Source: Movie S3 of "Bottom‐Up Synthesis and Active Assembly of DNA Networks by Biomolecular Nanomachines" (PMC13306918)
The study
The authors attach DNA primers, hybridised to template DNA, covalently to microtubules, let Φ29 DNA polymerase lengthen the DNA by rolling circle amplification (1–10 h in a tube), then place these microtubules on glass coated with kinesin motor proteins and add ATP, the motor's fuel. They ask how motor activity affects the DNA. It is a cell-free system; no living cells are filmed.

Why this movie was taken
It is one of several close-up views of individual DNA-tethered microtubules in the gliding assay. Microtubules are red and DNA is green, merged in a single panel. Confocal time series, 3.0 s between images, played at 7 images per second; many file frames are repeats. No clock or scale bar is visible in the frames seen; microtubules in the study average 7.4 ± 2.1 µm long. The polymerase time and tubulin concentration used for this movie are not stated.

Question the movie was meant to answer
What happens to the DNA, in shape and position, as the microtubules carrying it interact with the kinesin surface?

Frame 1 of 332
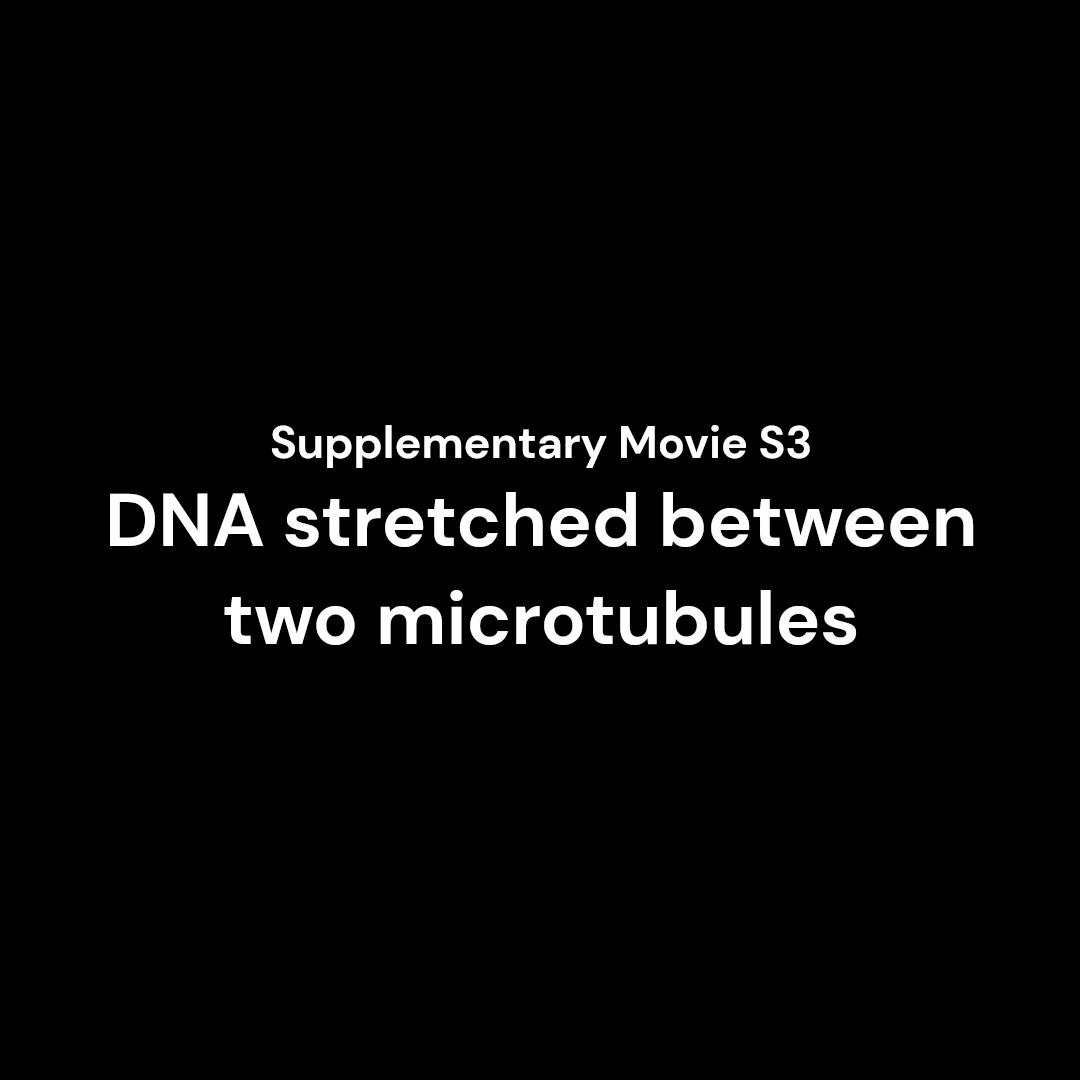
The system is a cell-free transport machine built from three proteins and a polymer. Kinesin motors are held on glass and, fuelled by ATP, step toward the plus end of any microtubule they bind; because the motors cannot move, the microtubule slides instead, minus end leading, typically at a few hundred nanometres to about a micrometre per second in other gliding assays. These microtubules carry cargo: primers covalently bound to tubulin, from which Φ29 polymerase has copied a template round and round into long, mainly single-stranded, repetitive DNA. Such DNA is flexible and coils up when slack, so it should straighten only if its two ends are pulled apart. One end is anchored on its own microtubule; the other could entangle with DNA on a neighbour or stick to the surface. Motor work could then become tension in the DNA.

The movie asks whether gliding does this, and where the DNA goes. So far only a title card is shown, announcing DNA stretched between two microtubules. That is the authors' reading, not yet evidence: no microtubule or DNA is visible, so their starting arrangement, the DNA's initial shape and whether the motors are running remain unknown.

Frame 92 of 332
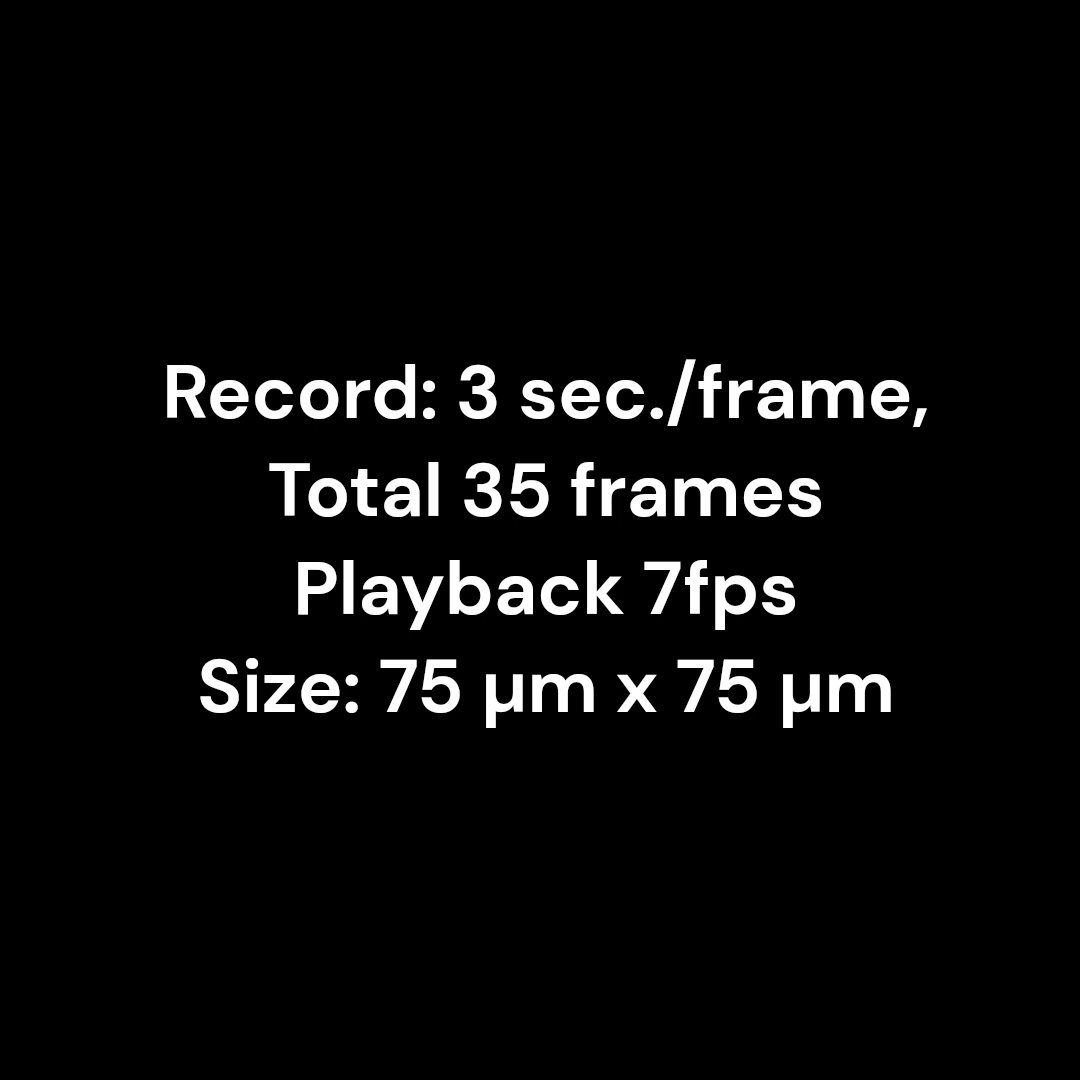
The microtubules and DNA are still not in view; a second card gives only the scale on which the motors will work. It states 35 images at 3 s intervals, about 100 s in all, over a 75 µm square, roughly ten average microtubule lengths across. At speeds usual in other gliding assays, kinesin would move a microtubule about 1–3 µm between images, so its path should be traceable, but snapping or recoil of DNA could be over within one interval.

The short recording also helps separate causes. In other work Φ29 polymerase copies from under 33 to about 130 nucleotides per second, depending on nucleotide supply (PMC10783495). Even the fastest rate would add only about 13,000 nucleotides in this time, several micrometres if fully extended, and the amplification was done beforehand in a tube. DNA that lengthens by many micrometres within a few images would therefore more probably be existing coils pulled out by moving microtubules than new synthesis.

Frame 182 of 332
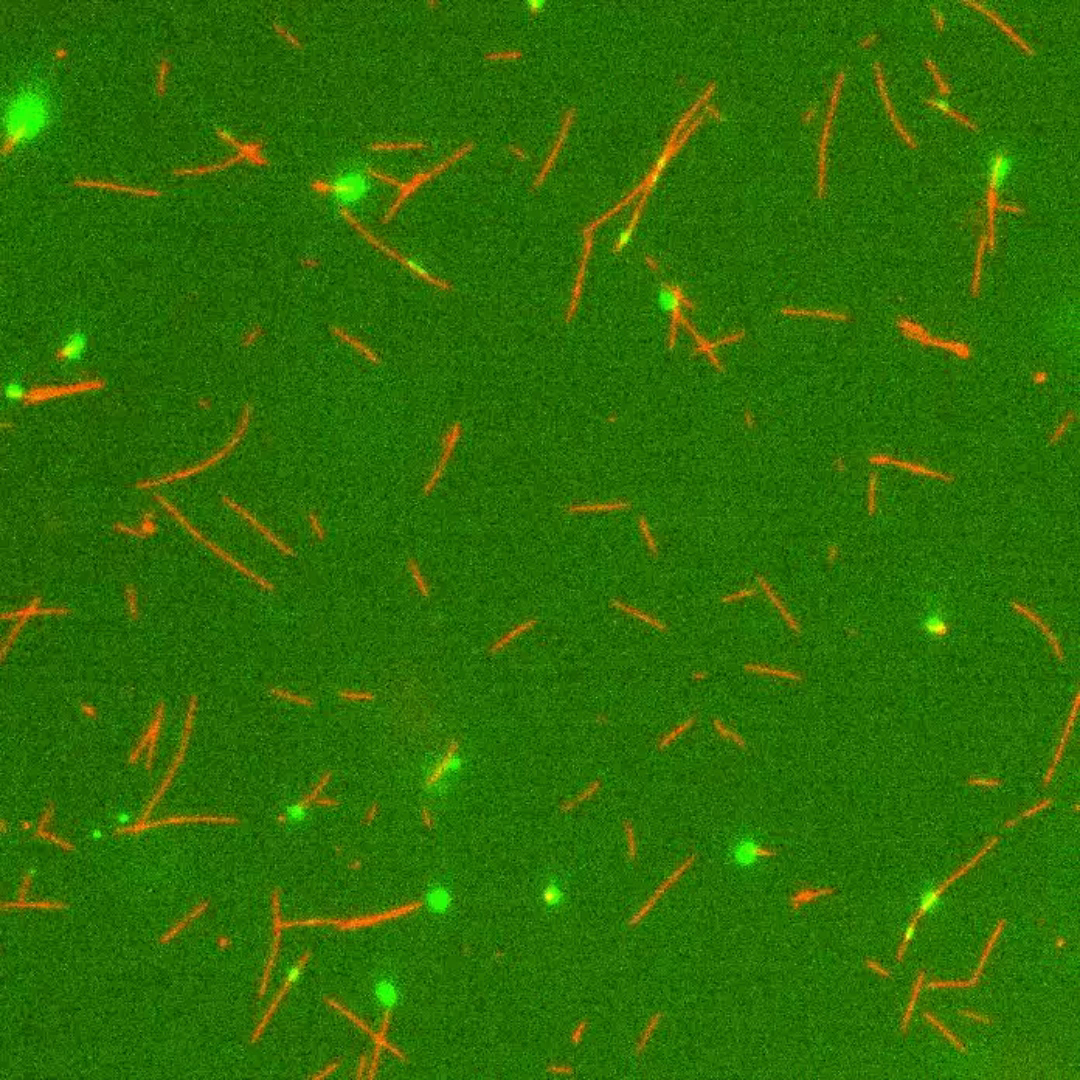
The DNA is now visible, mostly collected in compact clumps rather than drawn into threads. This is probably at or near the start of the recording, so it gives the arrangement before much motor work has been filmed. Dozens of microtubules lie flat and in focus, as expected if kinesin holds them along their length, but one image cannot show whether they are gliding.

Only a minority carry obvious DNA: clumps mostly about 1.5–2.5 µm across, the largest over 3 µm, sit at microtubule tips or beside their shafts, and smaller patches lie along a few shafts. Slack single strands coil up, and the larger clumps probably contain many entangled products. Several microtubules meet in forks or small clusters with DNA at or near the junction, so shared DNA may link them, although many bare microtubules also cross or touch. No clear DNA strand yet spans a gap between two microtubules, so stretching remains to be shown.

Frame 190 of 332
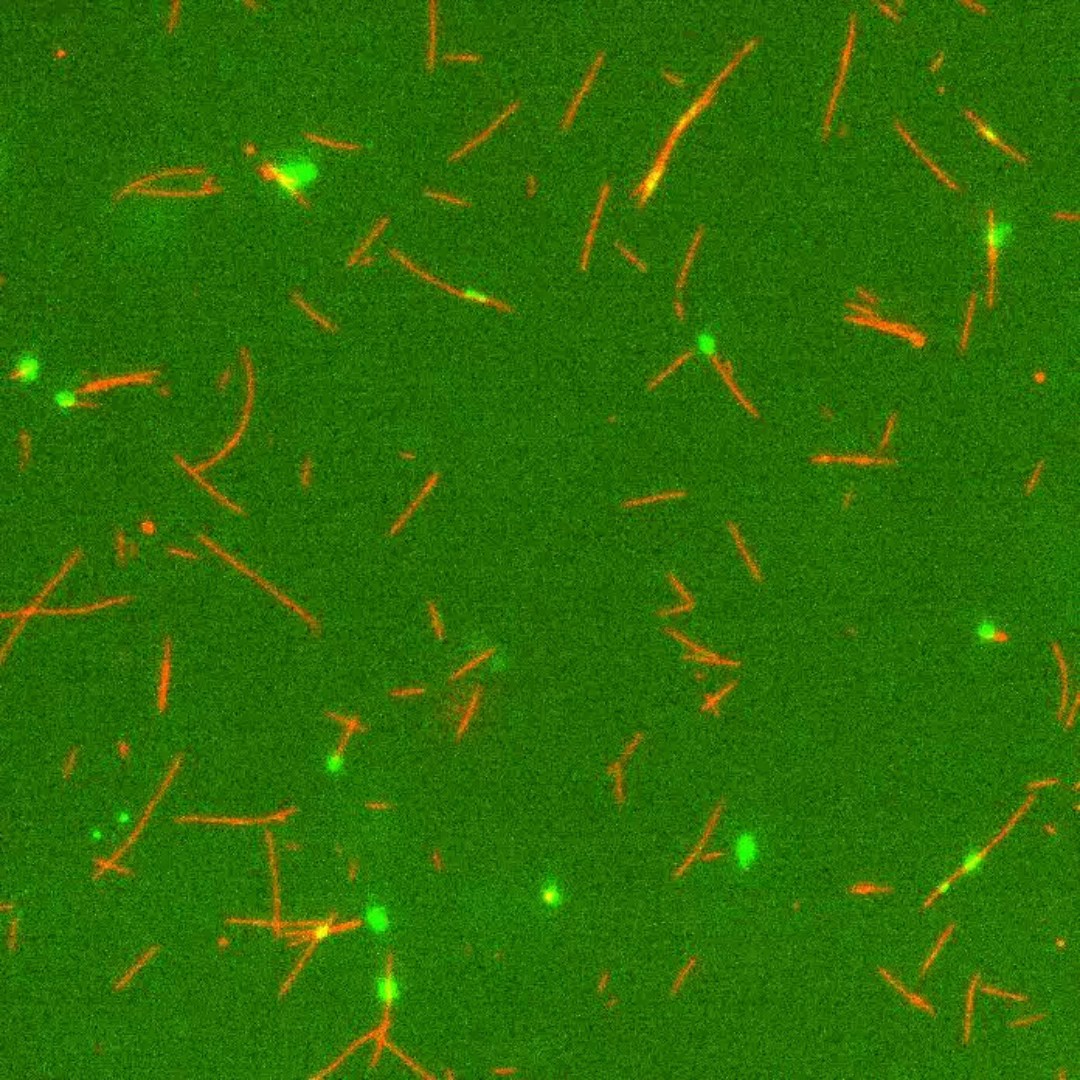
The motors are running: kinesin is sliding microtubules in many directions, and most attached DNA travels with them. Two new exposures have passed, about 6 s, and the long microtubule with a DNA patch near one end has moved about 4.5 µm, roughly 0.75 µm/s. Its patch keeps its place on the shaft, and another microtubule carries two patches forward at nearly constant spacing, as expected for DNA tethered to the lattice. Several larger clumps are also carried along, including one that follows behind its microtubule at a similar speed, so they offer little resistance.

A few clumps stay put while neighbours glide past, so they are probably stuck to the glass and could act as anchors. One large mobile clump has gone from round to tapered, pointing at its microtubule. That may be the first pull on coiled DNA, but rotation or a focus change could look similar, and no thread yet bridges two separating microtubules.

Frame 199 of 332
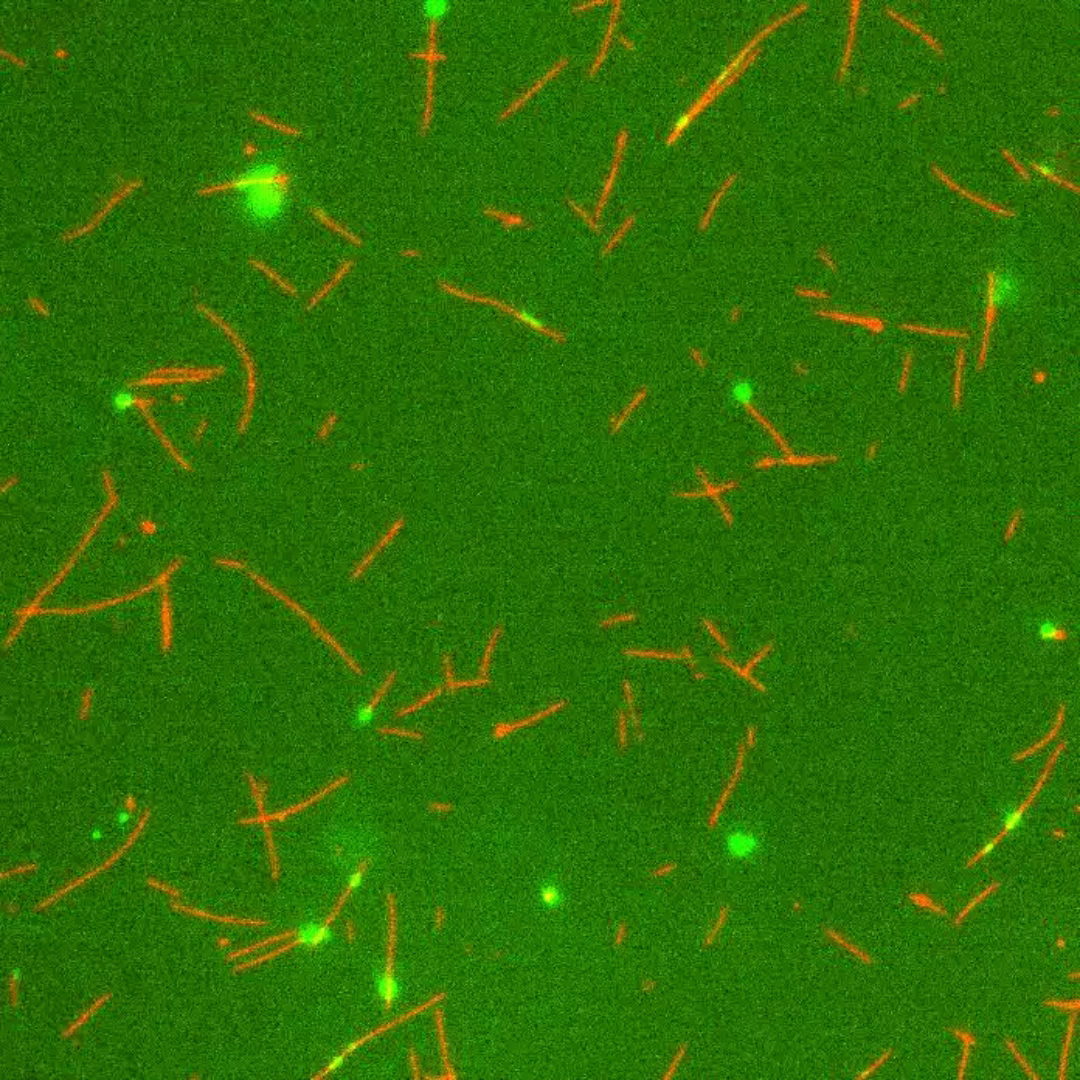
Kinesin keeps carrying DNA as trailing coils, while gliding repeatedly brings microtubules into contact with clumps and takes them away again. Over about 6 s, two microtubules that had met at one clump parted: one kept the clump close behind its rear end, while the other moved several micrometres off with no visible thread between them. That fork was therefore probably a chance meeting, although a single strand could be too faint to see.

The large clump that had tapered is round again and has moved little. One microtubule leaves it behind, while another, previously free of visible DNA, glides into it, so the taper now looks less like sustained stretching. DNA signal lies along the newcomer, but overlap cannot be told from attachment. Another microtubule slides past a fixed clump without drawing it out, suggesting no firm link. Elsewhere, a microtubule has just reached a bundle carrying DNA, the kind of encounter that could entangle strands and then load them.

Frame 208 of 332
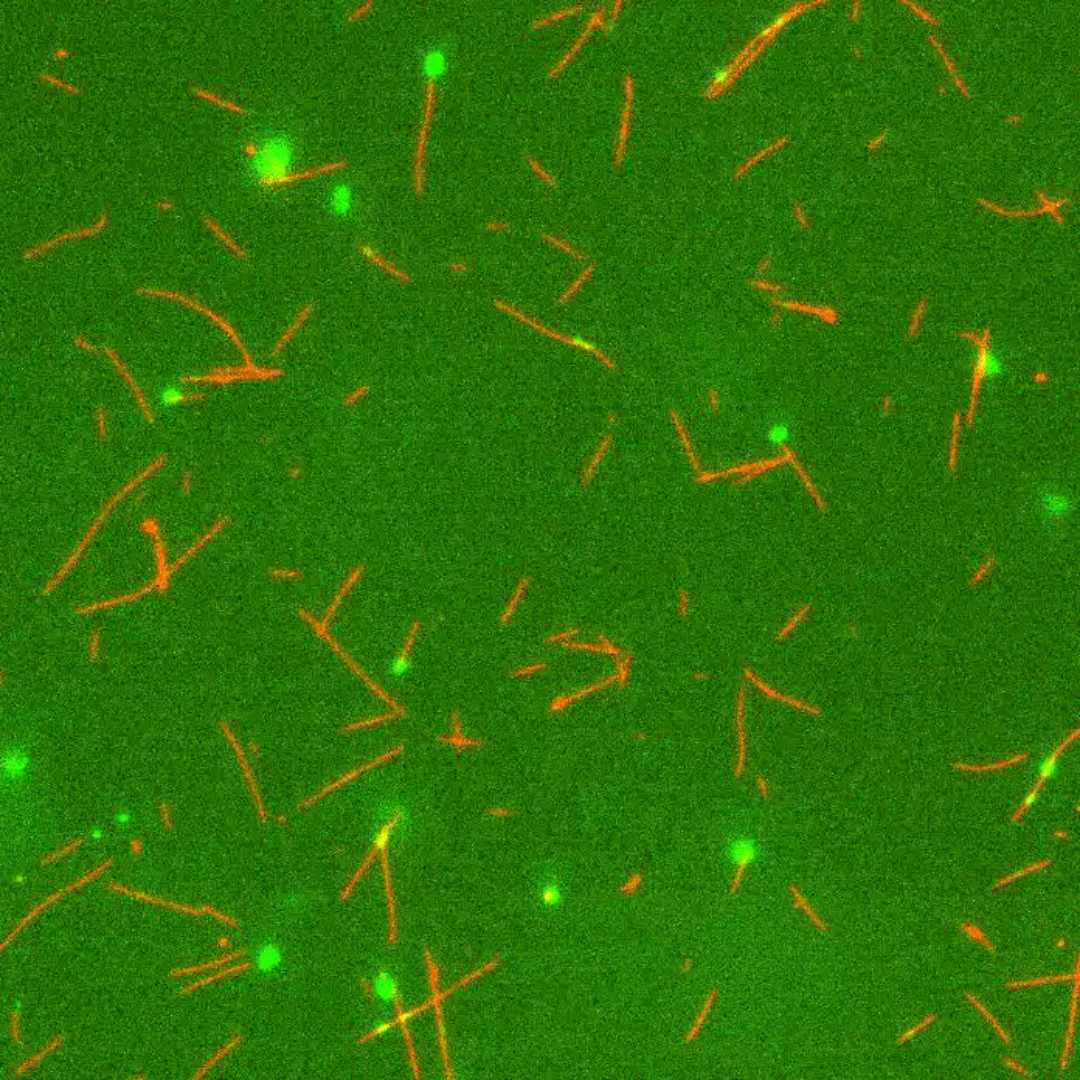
Kinesin keeps pulling meeting points apart without drawing out visible DNA, so contact alone does not create a load-bearing link. At the clearest fork, the microtubule with a DNA patch slid one way while the parallel pair moved off with the large clump trailing. Over about 6 s they separated by roughly 6–7 µm, with no visible strand in the gap and the clump still rounded. Another microtubule left its terminal clump sitting on the glass, so that DNA was either held weakly or never attached to it. Its other end has now met the DNA patch on the departing microtubule, a fresh chance to entangle.

Where the newcomer crossed the largest clump, a side lobe appeared and then a separate smaller clump. Gliding may have pulled off part of the tangle, but a second overlapping clump moving away would look the same. Elsewhere, compact coils still trail moving microtubules.

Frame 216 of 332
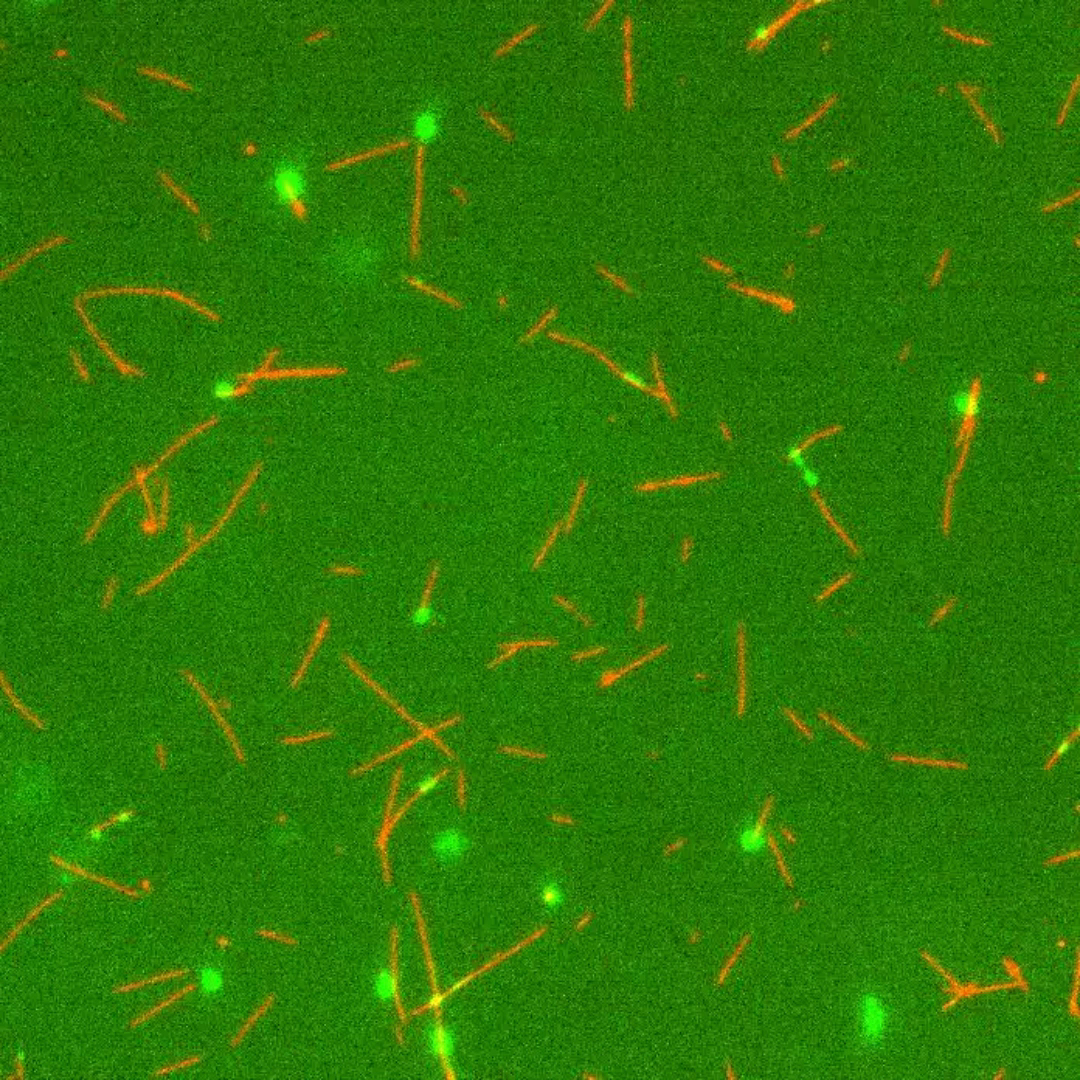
Kinesin now gives the first good candidate for DNA under tension between two microtubules. Over about 6 s, at the junction in mid-field, one microtubule glides away while a short one and its neighbour diverge. The clump shared by these last two, still compact after 3 s, has become two lobes about 2 µm apart, joined by fainter signal and lying between the microtubules' rear ends. Opposing pulls on entangled or shared strands would do this, though two overlapping clumps simply separating is still possible. If the link bears load, it should lengthen or break as the microtubules continue.

The third microtubule leaves with no visible DNA, so again not every contact attaches. The small clump that split from the largest one drifts and blurs, so it is probably floating free, released or never tethered. The largest clump now moves about 2 µm with a short microtubule, so it is not firmly anchored to the glass.

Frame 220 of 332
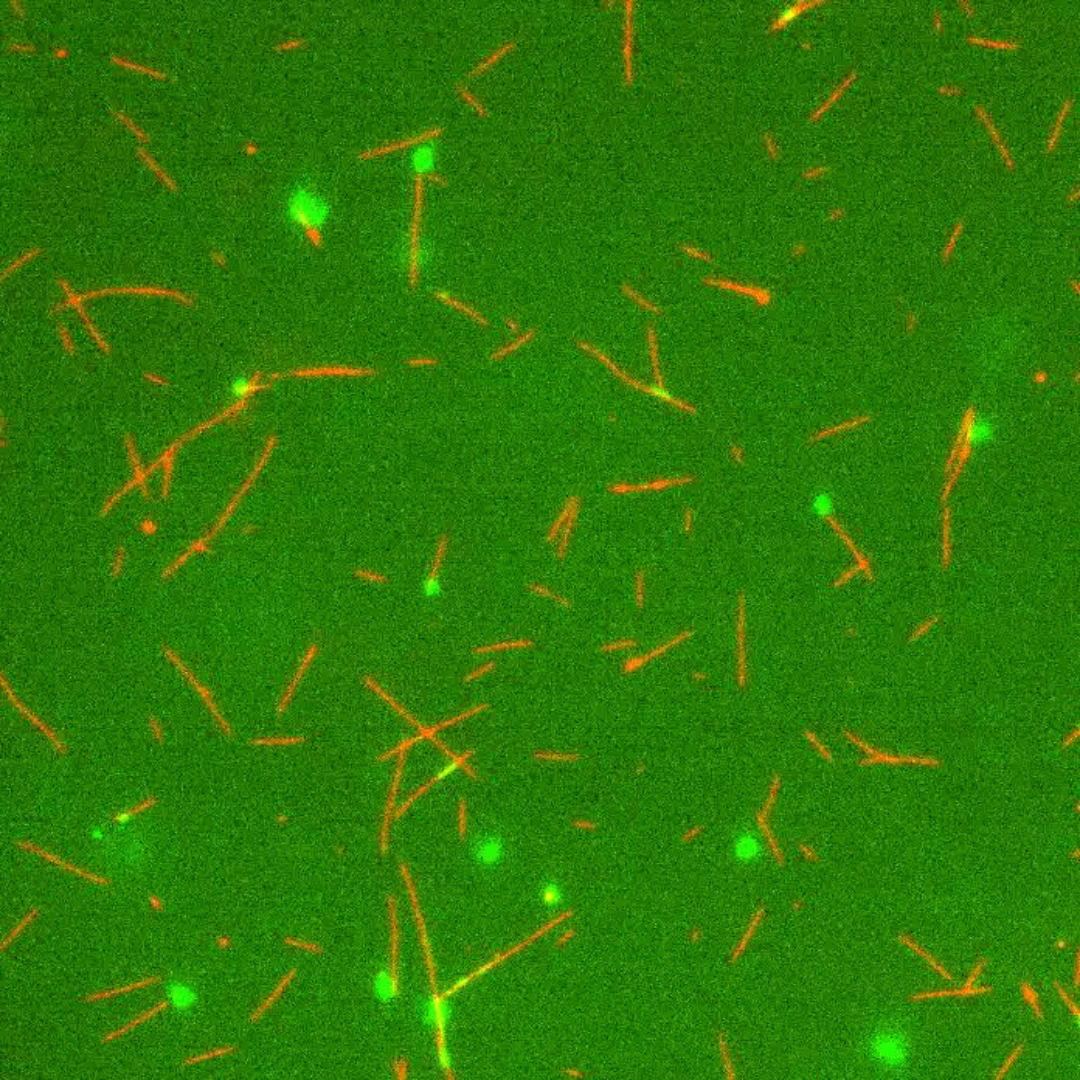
The best candidate for DNA stretched between two microtubules has lost its bridge within 3 s. Kinesin drew the short microtubule and its neighbour another 2 µm or so apart, widening the gap between their rear ends from roughly 3 to over 5 µm. The two DNA lobes are now one compact clump behind the neighbour, while the short microtubule leaves without visible DNA. This fits flexible strands that were briefly pulled out, then broke or slipped free at one end and recoiled. The release itself fell between exposures, and loosely associated coils coming together would look similar, so tension is probable but not proven.

Elsewhere, compact coils still trail their microtubules, including the largest clump, which advances another 2 µm or so. A new test is forming at the crossing near the lower edge: the rear of the diagonal microtubule now meets the shaft of another, with DNA signal along both. If their DNA has entangled, further gliding should draw a thread between them.

